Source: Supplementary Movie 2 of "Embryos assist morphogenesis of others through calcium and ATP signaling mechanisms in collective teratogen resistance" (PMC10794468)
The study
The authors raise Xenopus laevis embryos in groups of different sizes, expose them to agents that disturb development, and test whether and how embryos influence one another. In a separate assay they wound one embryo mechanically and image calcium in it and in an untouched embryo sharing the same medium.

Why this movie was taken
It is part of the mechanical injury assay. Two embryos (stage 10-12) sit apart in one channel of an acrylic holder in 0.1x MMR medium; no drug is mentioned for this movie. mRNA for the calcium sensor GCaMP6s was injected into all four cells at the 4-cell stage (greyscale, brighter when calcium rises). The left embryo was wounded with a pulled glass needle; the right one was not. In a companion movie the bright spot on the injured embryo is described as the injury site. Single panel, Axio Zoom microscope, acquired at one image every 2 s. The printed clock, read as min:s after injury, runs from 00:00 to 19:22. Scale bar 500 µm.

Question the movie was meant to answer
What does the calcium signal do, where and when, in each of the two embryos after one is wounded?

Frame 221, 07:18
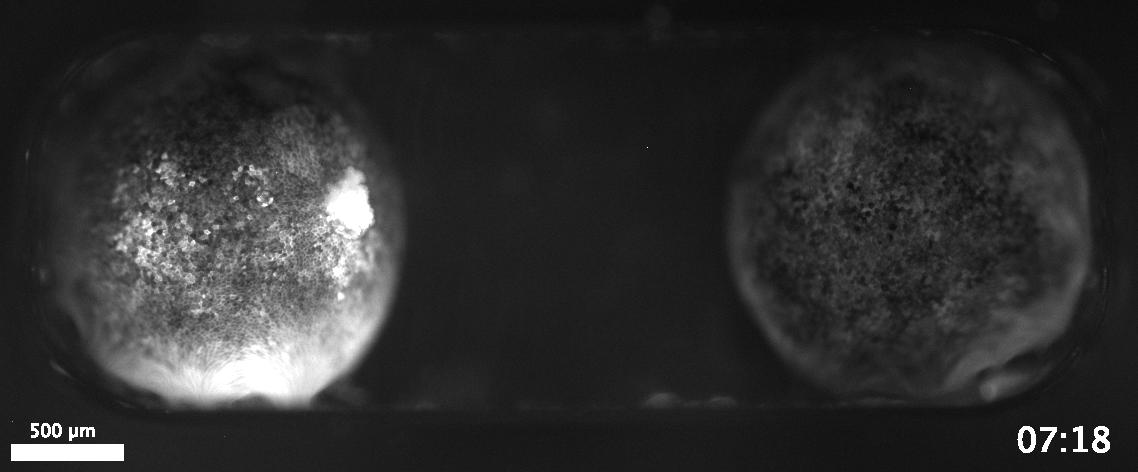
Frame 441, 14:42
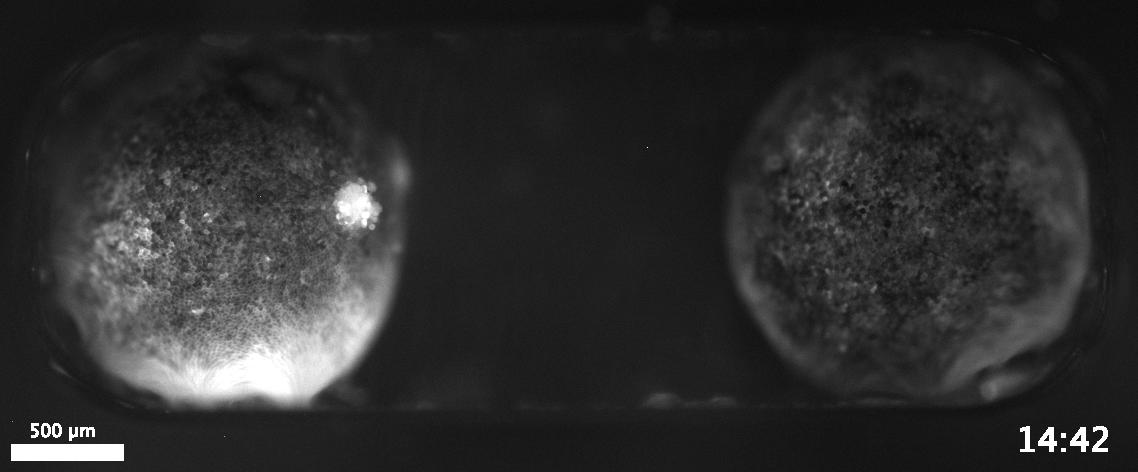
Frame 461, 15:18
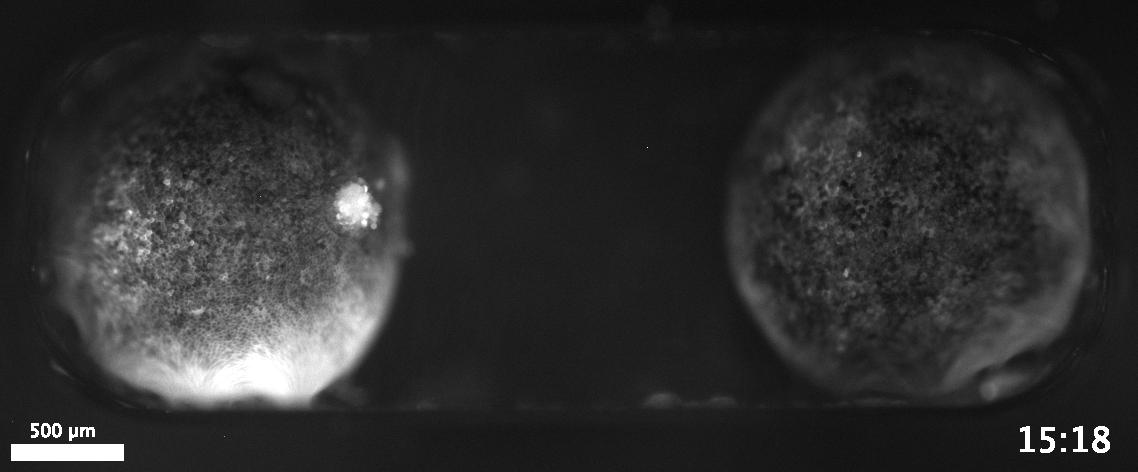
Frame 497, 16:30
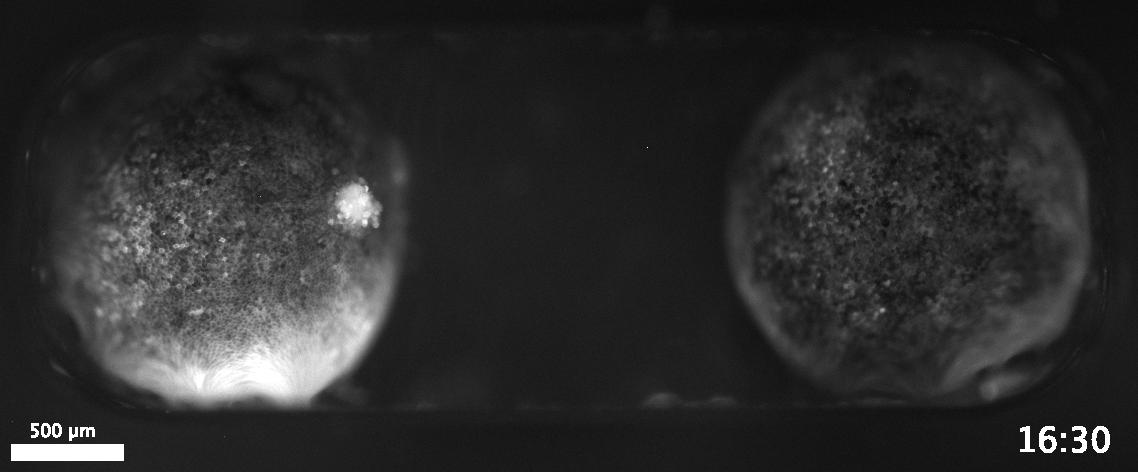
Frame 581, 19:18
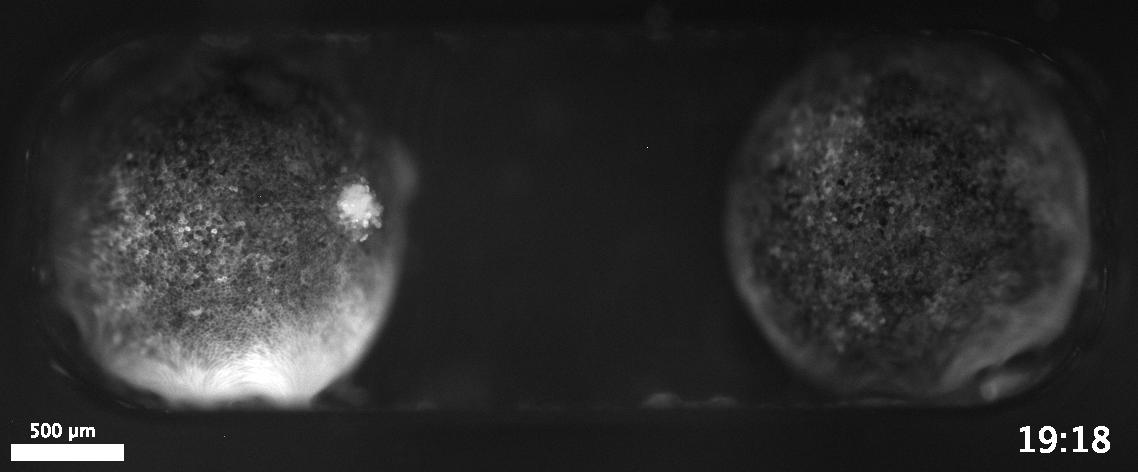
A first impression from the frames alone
Untouched embryo raises calcium late, from its facing edge inward, cell by cell. Seen: only rare isolated pulses until about 07:20. GCaMP6s then climbs from about 07:45 in the facing quarter-millimetre, and active cells reach about 0.25 mm in by 09:40 and 0.6 mm by 14:15, with no sharp front. The embryos are about 1.4 mm apart and not touching. Inference: a signal released by the wound crosses the medium and recruits cells as local concentration passes threshold. The loose salt-and-pepper recruitment differs from the dense front in the wounded embryo, which suggests near-threshold stimulation without strong relay. Limits: part of that side was paler from the start, and one pair without an unwounded control cannot exclude spontaneous activity.

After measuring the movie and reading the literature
Untouched embryo's calcium flashes start facing wounded neighbour
About eight minutes after one frog embryo is wounded, cells in an untouched embryo 1.4 mm away begin flashing with calcium, first near the side facing the wound and then more often further in; the paper reports the late response, but its authors removed the claim about where it starts during peer review.

The missing controls come first: no unwounded pair, barrier, tracer or receptor block is filmed, so this concerns where and when calcium rises, not proven cause.

The file repeats one clip three times; merged, it gives a 2 s series of one pair. The observation holds. In the first 7.3 min the untouched embryo shows 17 pulses, none within 350 µm of its facing edge. Then cell-sized flashes of about 40 s appear there: 9 of the next 11 events (p=1e-4), and 135 of 356 overall. The total rate rises about 13-fold. Activity thickens inward, median distance moving from 277 to 497 µm, without a sharp front; scattered flashes run ahead. Drift, scattered light and initial brightness do not explain it, and planted transients are found about as well on the far side. One point weakens the reader's case: early pulses already favoured the facing half (14 of 17), and the later share (330 of 356) is not significantly higher (Fisher p=0.14). What is new after wounding is the outer facing zone and the rate.

In Movie 3, five of nine uninjured embryos clearly responded, all starting within 41 degrees of the injured one at four thresholds; one close neighbour and three outer embryos did not. In Movie 4 added ATP starts the response on its own side. A patch that merely happens to face left is thus unlikely. But both movies show fast dense fronts, so the late, loose recruitment was not repeated.

The best reading is a released substance making the nearest cells likelier to fire; the paper's suramin data fit. How it travels is open. Movie 3 neighbours and ATP in Movie 4 respond too soon for simple diffusion, so flow probably helps. I tested whether fronts slow as diffusion predicts: clearly in one Movie 3 embryo, mostly in a second, irregular in the rest, undecidable in the main movie, and near constant in Movie 4. I dropped that idea. Absence of relay is also untested.

The paper reports the transfer, the 5-10 min delay, bursting, slow receiver speed and a diffusible carrier. Fig 8d runs from the embryo centre; Fig 9b only draws a facing-side patch. The review file shows that the authors had noted adjacent starts 'in many cases' and removed the claim when asked for statistics. So this is largely their own finding; what is left is the count supporting it. Calcium signals carried by diffusing ATP without relay are known in astrocytes (PMC5640625), and wound lysate acting on unwounded Xenopus epithelium is known (PMC12516192).

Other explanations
1. Spontaneous or developmental activity of a competent patch, unrelated to the wound (about 12%). For: 14 of 17 early pulses in the facing half, Fisher p=0.14; no unwounded pair filmed. Against: 13-fold rise; 0 of 17 early pulses in the outer facing 350 µm; five differently placed receivers in Movie 3; 10 min baselines in Supp Fig 7 show only small fluctuations.
2. Signal arrives everywhere but only facing tissue is competent (about 13%; can coexist). For: orientation unknown; events beyond 1050 µm stay at baseline (0.27 to 0.33/min). Against: Movie 3 start sites rotate with bearing.
3. Bulk flow as carrier or co-carrier (about 45%; not exclusive of the main reading). For: Movie 3 and 4 timings. Against or open: no tracer; the blob leaving the injured embryo (about 9-10 min) comes after receiver onset.
4. Renewed release: the injured embryo's facing rim brightens again at about 7-10 min (121 to 154 grey levels), alongside receiver onset. Coincidence or second release cannot be told; 1.4 mm in about a minute would need flow.
5. Regenerative wave in the receiver as main mode (about 15%). Against: Spearman about 0.2, no front. For: dense fronts in Movies 3 and 4; Movie 4's runs at a near-constant about 9 µm/s after its first steps.
6. Artefact of scatter, focus, drift or expression (under 3%). Against: checks.

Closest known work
Nearest: PMC10794468 (source, opened). Same response, delay, bursting and proposed ATP route; facing-side entry was withdrawn, unquantified. Left as new: only counts of entry side in these movies.
PMC12516192 (opened, passages): wound lysate and ATP contract contiguous or non-wounded Xenopus epithelia through P2Y2; contraction under perfusion, no calcium spread from a facing edge.
PMC10918254 (opened, passages): undamped, excitable wound calcium waves in Xenopus gastrulae, within one embryo.
PMC5640625 (opened, passages): in astrocytes, distal calcium transients are slow and carried by diffusing ATP across cell-free areas without relay; same mechanism class as the reader proposes, at 100-300 µm in culture.
PMC9586480 (abstract only): diffusion and bulk flow of released messengers carry wound calcium waves in plants.

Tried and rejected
Slowing, L-squared front as the explanation of the paper's slow receiver speed: tested and dropped. Facing-half share as evidence: dropped, Fisher p=0.14. Single front speed: dropped, rho about 0.2. Mean difference maps were dominated by tissue-motion speckle. Band-mean onset thresholds were non-monotonic, with brightness steps near 3.3, 10 and 15-17 min. The Movie 3 'bottom-right' response overlapped the printed clock; with the clock masked it gave no response above 400 px. Faint Movie 3 responses went against direction at single thresholds: 'right' 474 px at 86 degrees, 'far-left' 805 px at 76 degrees. The Movie 3 'bottom' responder has a bright spot at 00:00 and may have been touched; without it, 4 of 4. A check (syntax) and part of a check (memory) failed and were rerun.

